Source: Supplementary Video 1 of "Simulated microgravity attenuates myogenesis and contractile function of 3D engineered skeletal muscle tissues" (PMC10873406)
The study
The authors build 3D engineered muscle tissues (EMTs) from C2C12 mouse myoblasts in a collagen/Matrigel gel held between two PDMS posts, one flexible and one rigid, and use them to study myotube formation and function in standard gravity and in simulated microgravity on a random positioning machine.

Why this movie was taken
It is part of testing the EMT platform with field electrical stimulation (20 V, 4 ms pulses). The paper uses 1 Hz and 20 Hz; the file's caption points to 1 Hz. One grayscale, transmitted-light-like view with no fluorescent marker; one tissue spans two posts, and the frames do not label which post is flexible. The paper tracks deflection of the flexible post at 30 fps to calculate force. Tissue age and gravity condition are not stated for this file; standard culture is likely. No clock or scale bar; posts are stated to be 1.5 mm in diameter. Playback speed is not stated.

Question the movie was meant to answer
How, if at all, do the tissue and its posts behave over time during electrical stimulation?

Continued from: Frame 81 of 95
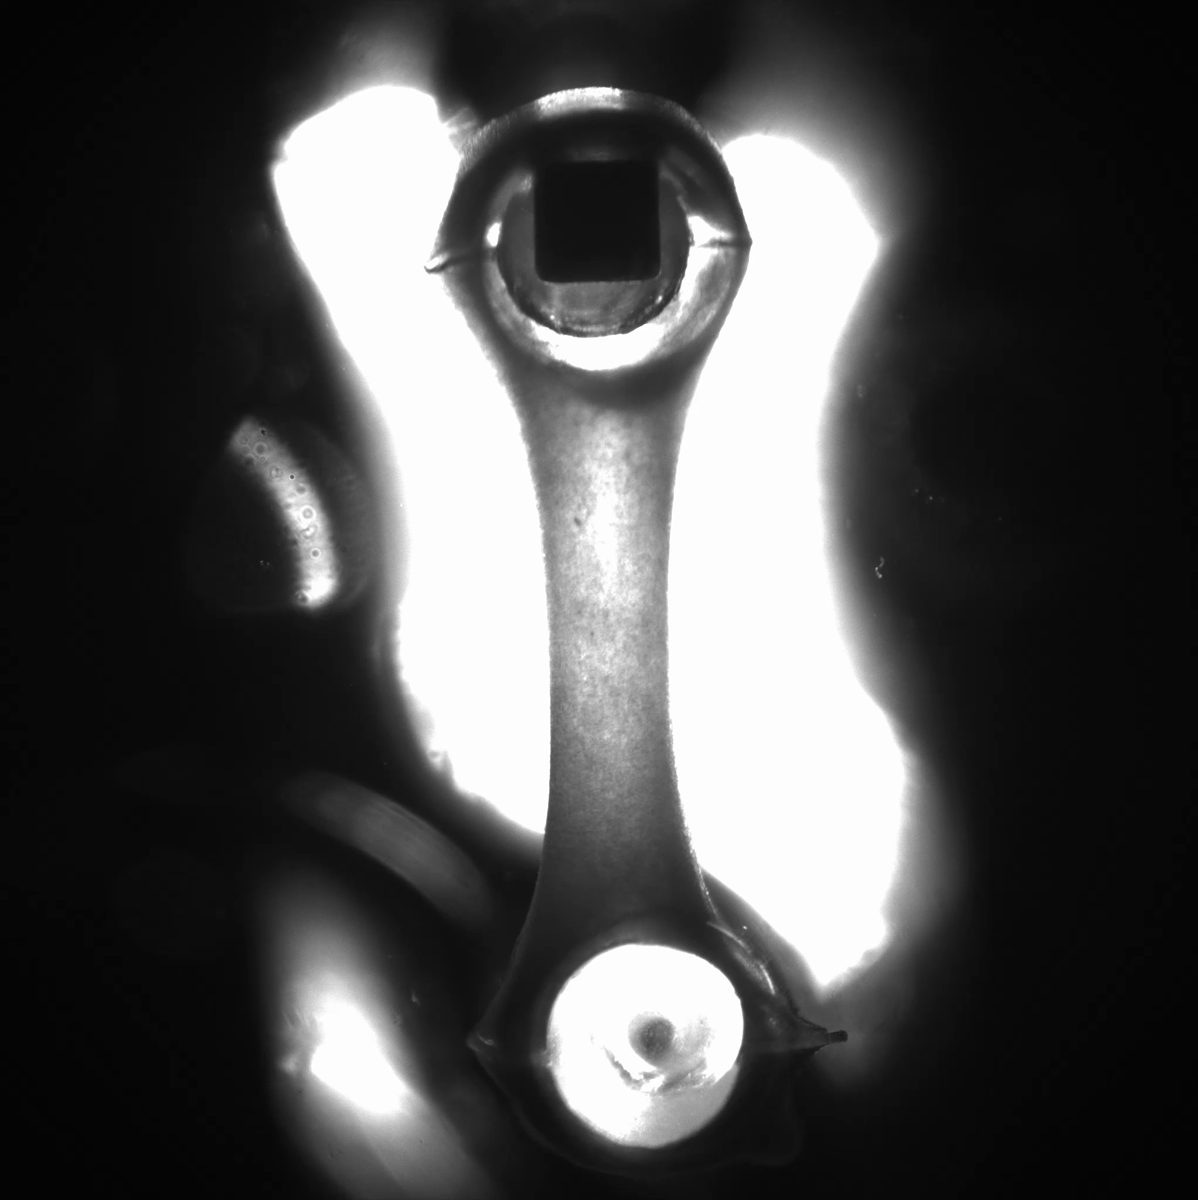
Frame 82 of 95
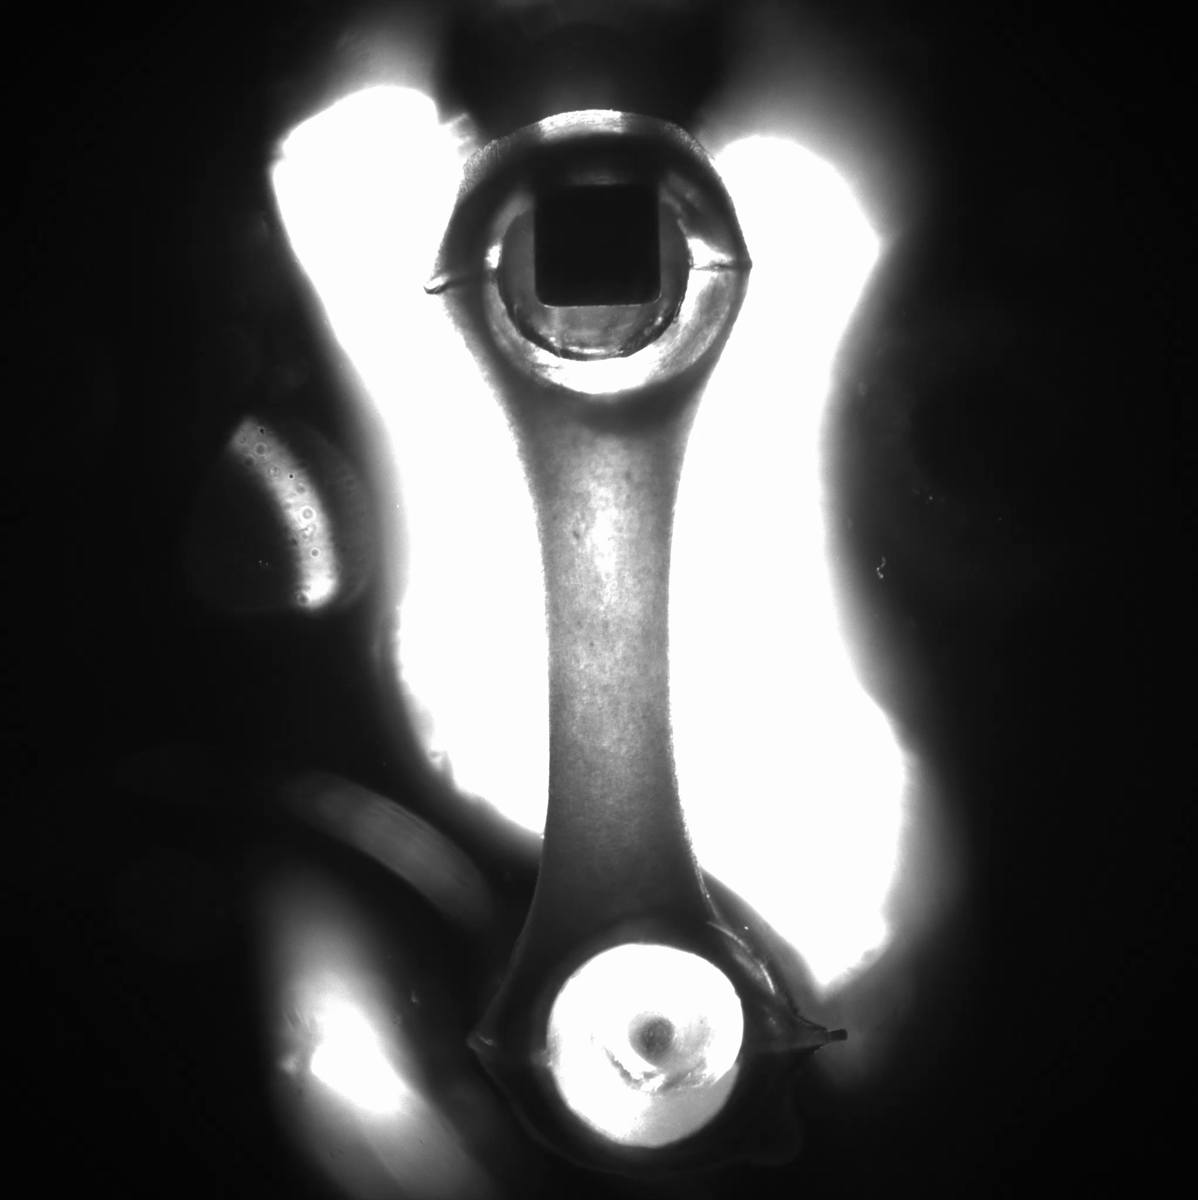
The myotubes are contracting for a third time, confirming that the ridge shift in the last note was a real onset. The flexible post and its collar swing about 0.18 mm toward the fixed post, which stays put. The dark speck follows by a little over half as much, so the strip, now about 4% shorter, again shares the shortening along its length.

This single step is about one and a half to two times the matching step of the earlier twitches, and about equals their first two rising steps combined. A skipped video frame would explain it neatly. Otherwise, the pull rose faster, for example because more myotubes fired in synchrony or released more calcium. The deflection, about 0.2 mm, is still a little below the earlier peaks, so it does not yet show greater force; a higher peak would favour a stronger twitch, while an early peak of ordinary size would leave a skipped frame or a faster rise possible.

Three onsets at such regular spacing make pacing near 1 Hz more convincing, although the pulses remain unmarked.

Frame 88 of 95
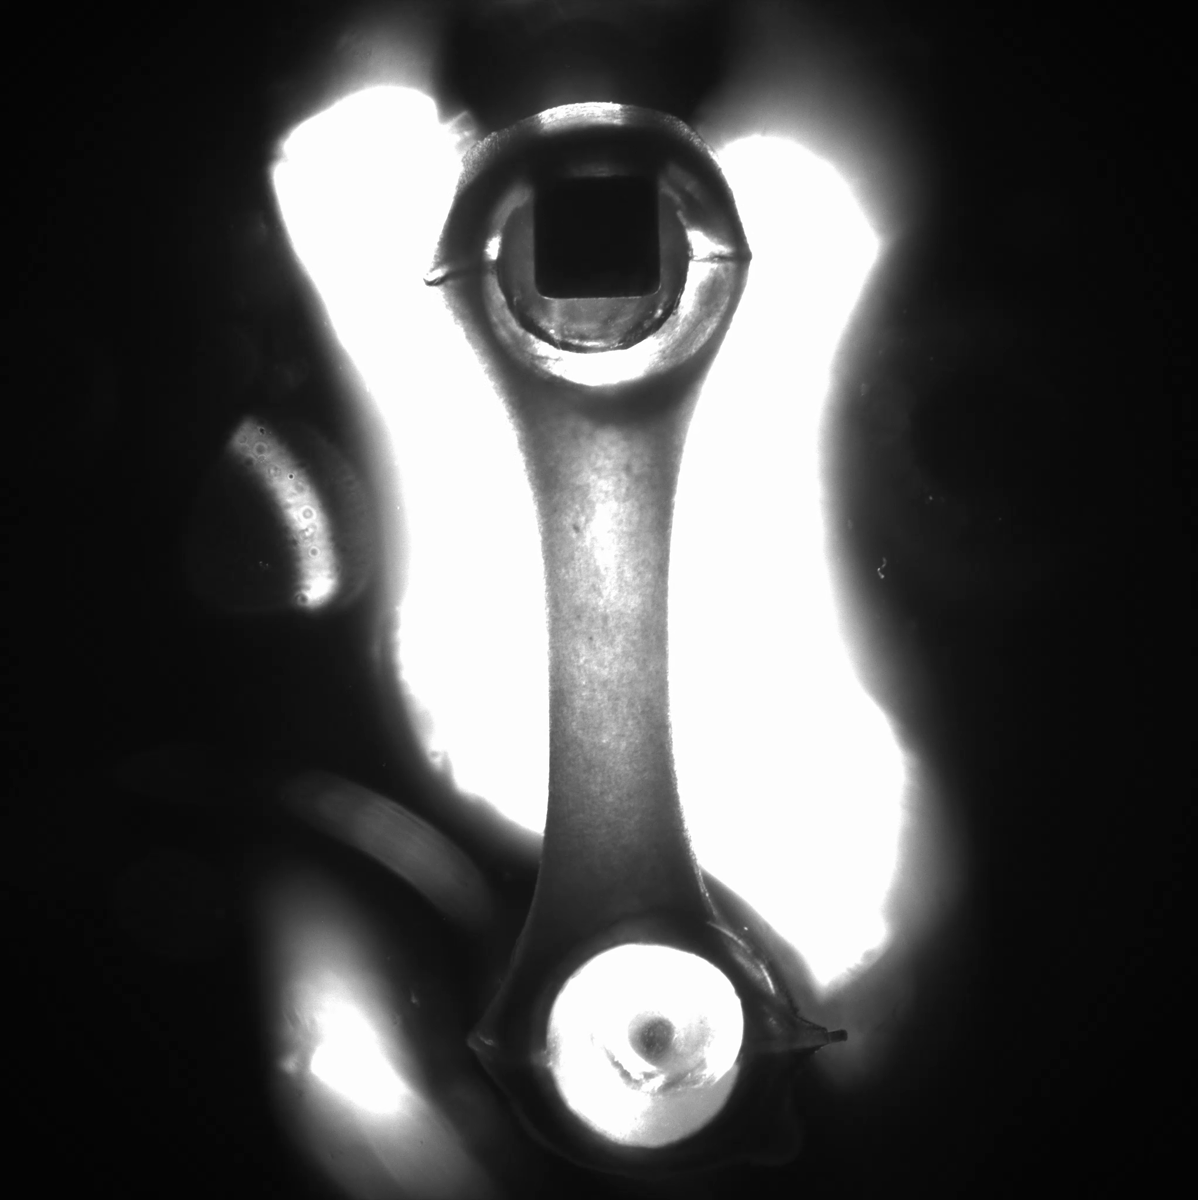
The myotubes complete the rise of their third twitch and begin to relax. The flexible post gains only about 0.04 mm more, holds for about a frame, then gives back roughly 0.1 mm while the fixed post stays put. The dark speck gives back about 0.07 mm, more than half of its displacement. About two thirds of the re-lengthening so far therefore lies between the speck and the fixed post, and the tissue next to the flexible post again lets go later.

The peak is near 0.245 mm from the starting position, or about 0.22 mm from the rest before this pull, equal to the first two twitches, so the large first step did not lead to a stronger contraction. The peak came about one frame early, but if one frame is missing from the rise, the pause and recoil line up well with the first twitch. A skipped frame is therefore the simpler reading, though a genuinely faster rise remains possible.

The equal size and similar recoil suggest repeatable calcium release and reuptake, with cross-bridges again detaching as the post stretches the strip. Nearly half of the twitch is recovered, with no visible fatigue over three beats.

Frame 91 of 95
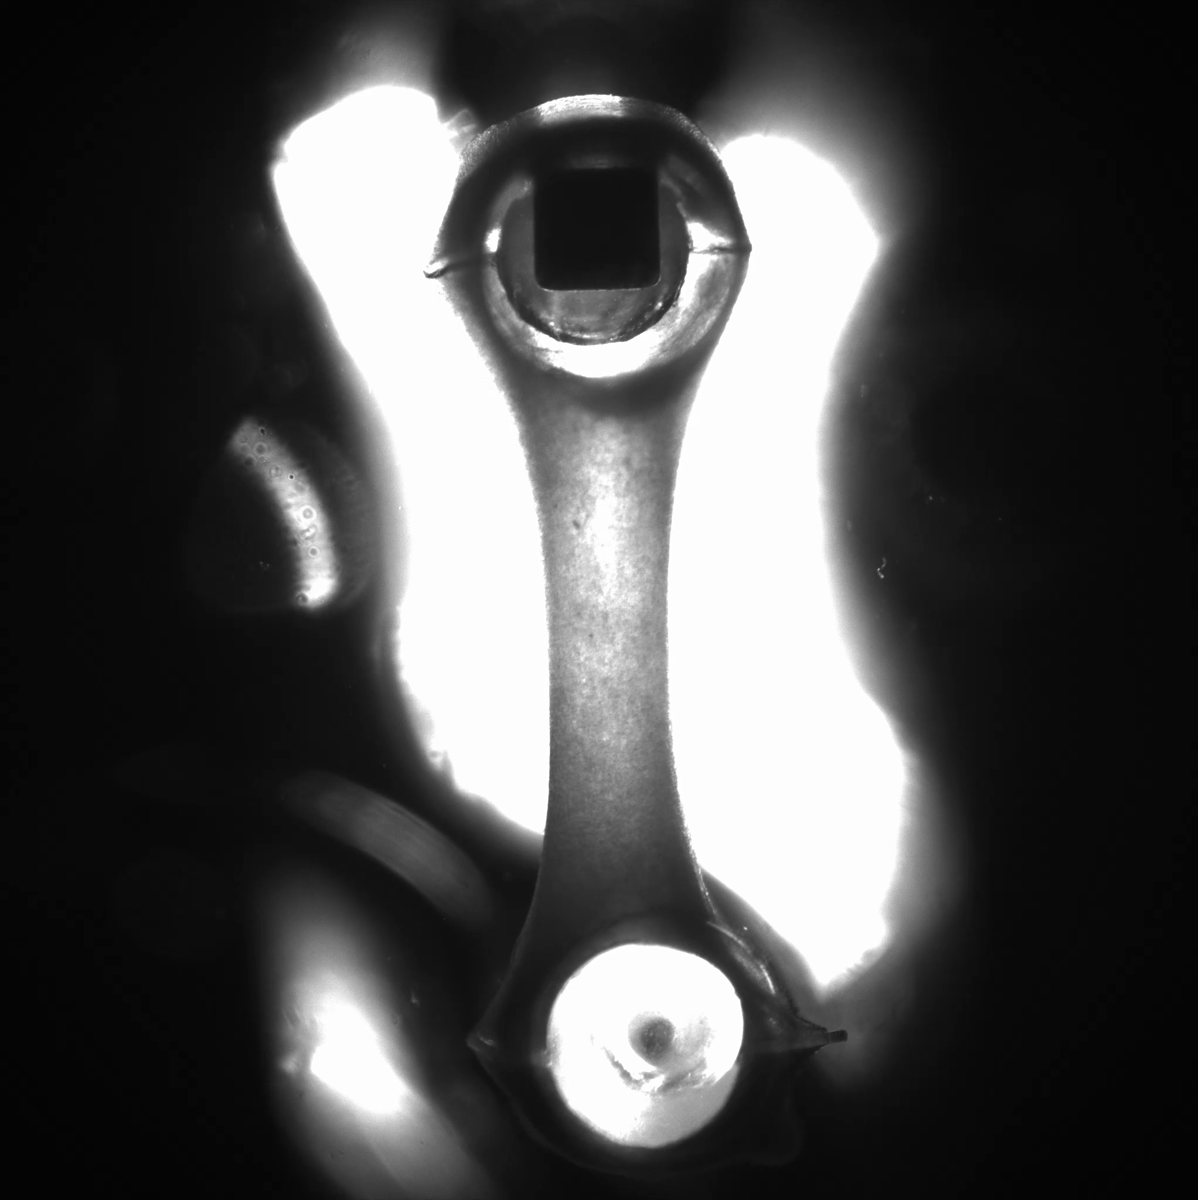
The myotubes keep relaxing from their third twitch, and the bent post continues to stretch the strip out. The flexible post and its collar move about 0.06 mm further from the fixed post, in steps of roughly 0.02 mm that are shrinking, while the fixed post stays put. Nearly three quarters of this twitch is now recovered, leaving about 0.06 mm above the rest that preceded it. The dark speck returns by almost 0.03 mm, so re-lengthening is now shared about evenly between the two sides of it. The tissue next to the flexible post, slower to start, still holds most of the remaining shortening.

This nearly repeats the second relaxation. It runs slightly ahead of it, by about a frame, which again suits a skipped frame in the rise. The sarcoplasmic reticulum is probably still lowering calcium, and cross-bridges are detaching, with no visible slowing by the third beat. Gel viscosity may still shape the return.

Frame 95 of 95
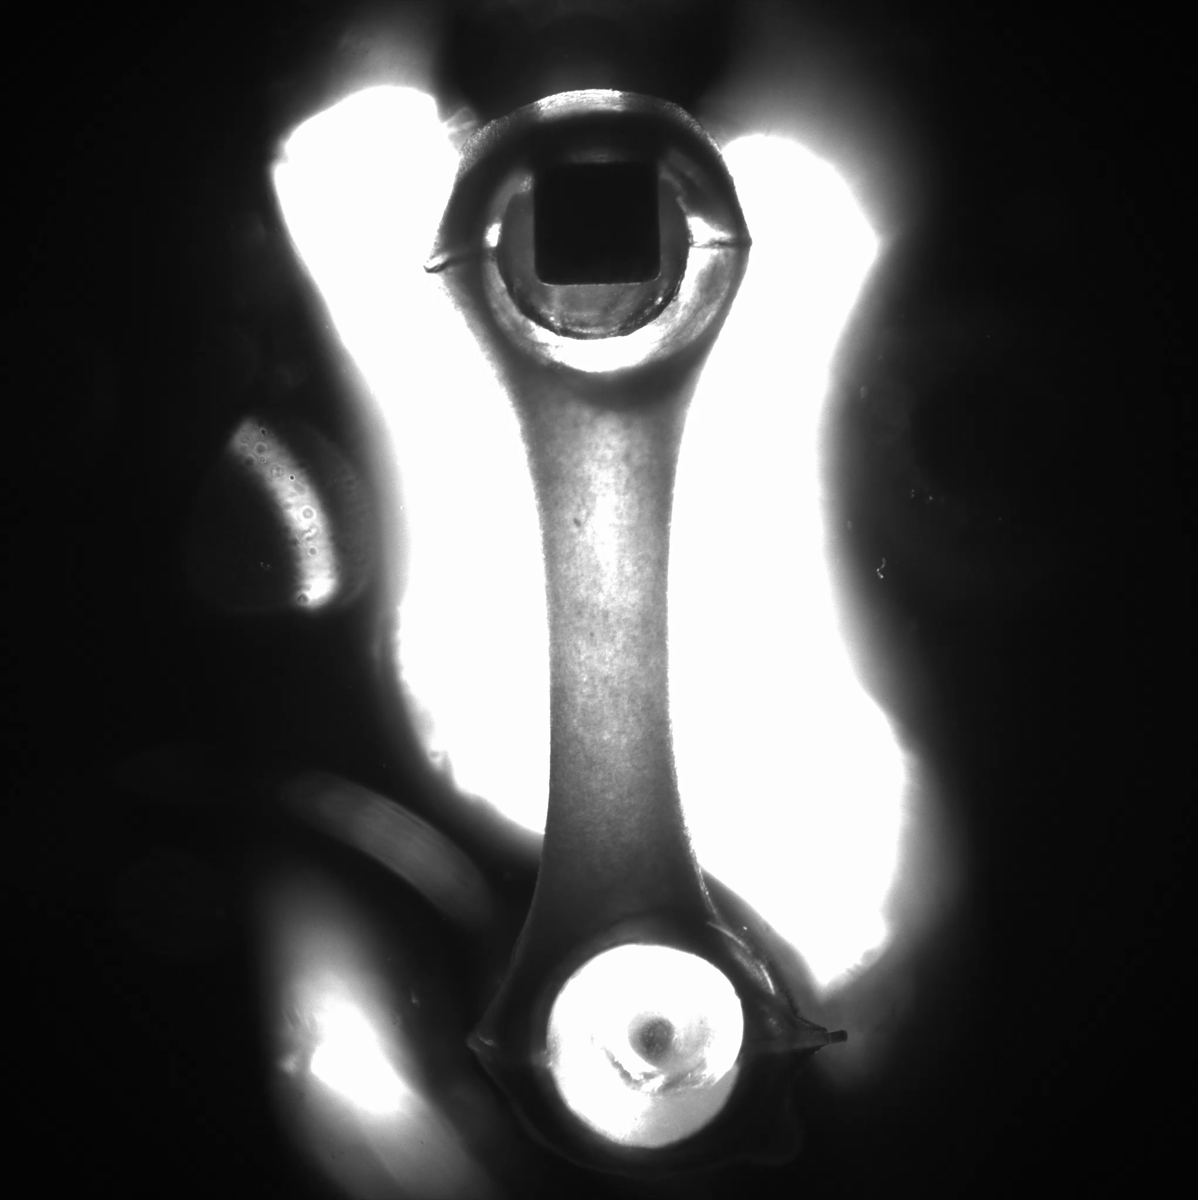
The myotubes enter the slow tail of their third relaxation, and the movie ends before they fully rest. The flexible post and its collar move another 0.04 mm or so away from the fixed post, in steps of about 0.01 mm, half the earlier size. The fixed post stays put and the dark speck returns by about 0.015 mm. About 0.02 mm remains above the rest before this pull, and 0.04 mm from the starting position, much as at this stage of the second twitch.

Calcium has probably fallen far enough to leave few active cross-bridges, while the straightening post loses restoring force and gel drag may prolong the return.

Over the movie, the tissue gives three separate twitches about 1.03 to 1.07 s apart at 30 frames per second. Each bends the flexible post by about 0.22 mm from the rest before it, and the first two relax by about nine tenths before the next begins. This fits functional myotubes contracting together under 1 Hz pacing, with no visible fatigue or fusion. Without marked pulses or an unstimulated control, the trigger is inferred, and three beats cannot test endurance.

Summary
Fused C2C12 myotubes in a collagen/Matrigel strip appear to convert electrical excitation into force: calcium release lets myosin pull on actin, the strip shortens and the flexible post bends. Calcium reuptake then frees cross-bridges and the post stretches the strip out. These molecular steps are inferred; the movie shows the mechanics. In C2C12 cultures pulsed at 1 Hz, calcium does rise in step with each pulse (PMC3534077).

At an assumed 30 frames per second, the tissue makes only one faint pull in the first 0.6 s, then twitches three times, with onsets near 0.6, 1.6 and 2.7 s (frames 18, 50 and 81). Each pull peaks within roughly 0.15 s, falls by half in about 0.2 s and then trails off for the rest of the cycle. Taking each post's round outline as 1.5 mm wide, the three twitches bend the flexible post by about 0.22 mm each, measured from the rest before each pull, or about 5% of the strip. The opposite post moves toward it by about 2% of that, as expected for a rigid anchor sharing the same load.

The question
The movie answers this clearly for mechanical behaviour and partly for stimulation. The tissue shortens repeatedly and bends one post, the one with the square insert, then lengthens as that post recoils. Frames 18–22, 50–53 and 81–83 show the pulls; frames 23–48, 54–80 and 85–95 show relaxation. The twitches stay separate, about 1.03 to 1.07 s apart, and are equal in size, so there is no visible fatigue or potentiation.

This fits 1 Hz pacing and argues against 20 Hz. The paper's tetanus movie, of what looks like the same tissue, shows the contrast: one fused contraction that bends the post nearly twice as far as a twitch and holds it. The strip is also flat before frame 18, without the slow tail that a twitch one second earlier would leave, so the train probably starts within the movie. However, pulses are unmarked and playback speed is assumed, so the trigger is inferred. Force cannot be given without post stiffness, and three beats cannot test endurance.

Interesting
1. Shortening and relaxation are uneven along the strip. The third next to the flexible post shortens by about 8% at the peak, the rest by about 4%. The longer part near the fixed post also lets go first, reaching half relaxation some 2 to 5 frames earlier. Local differences in myotube density, maturity, calcium clearance or stiffness could explain this. Confidence is high in the pattern, seen in all three twitches, and low in its cause; strain mapping with calcium imaging, then myosin and actinin staining, would test it.

2. Small one-sided pulls of less than 0.01 mm occur between the twitches, around frames 7–12, 34–37 and 66–68. They arise in mid-strip, on the side away from the speck. Similar one-sided pulls recur in the tetanus movie after the big contraction has ended. A few myotubes probably contract spontaneously, as some unstimulated C2C12 myotubes do (PMC3534077). The first precedes any twitch, which argues against all of them being echoes of a pulse. Confidence is good that they are real, moderate on cause; calcium imaging without stimulation would test it.

3. The strip does not quite regain its starting length: about 0.02 mm of deflection is left before the second and again before the third twitch, so the offset does not grow. Residual cross-bridge activity, slow gel recovery or post creep could explain it. Confidence is high in the offset, low in its cause; a rest period and a myosin inhibitor would separate these.

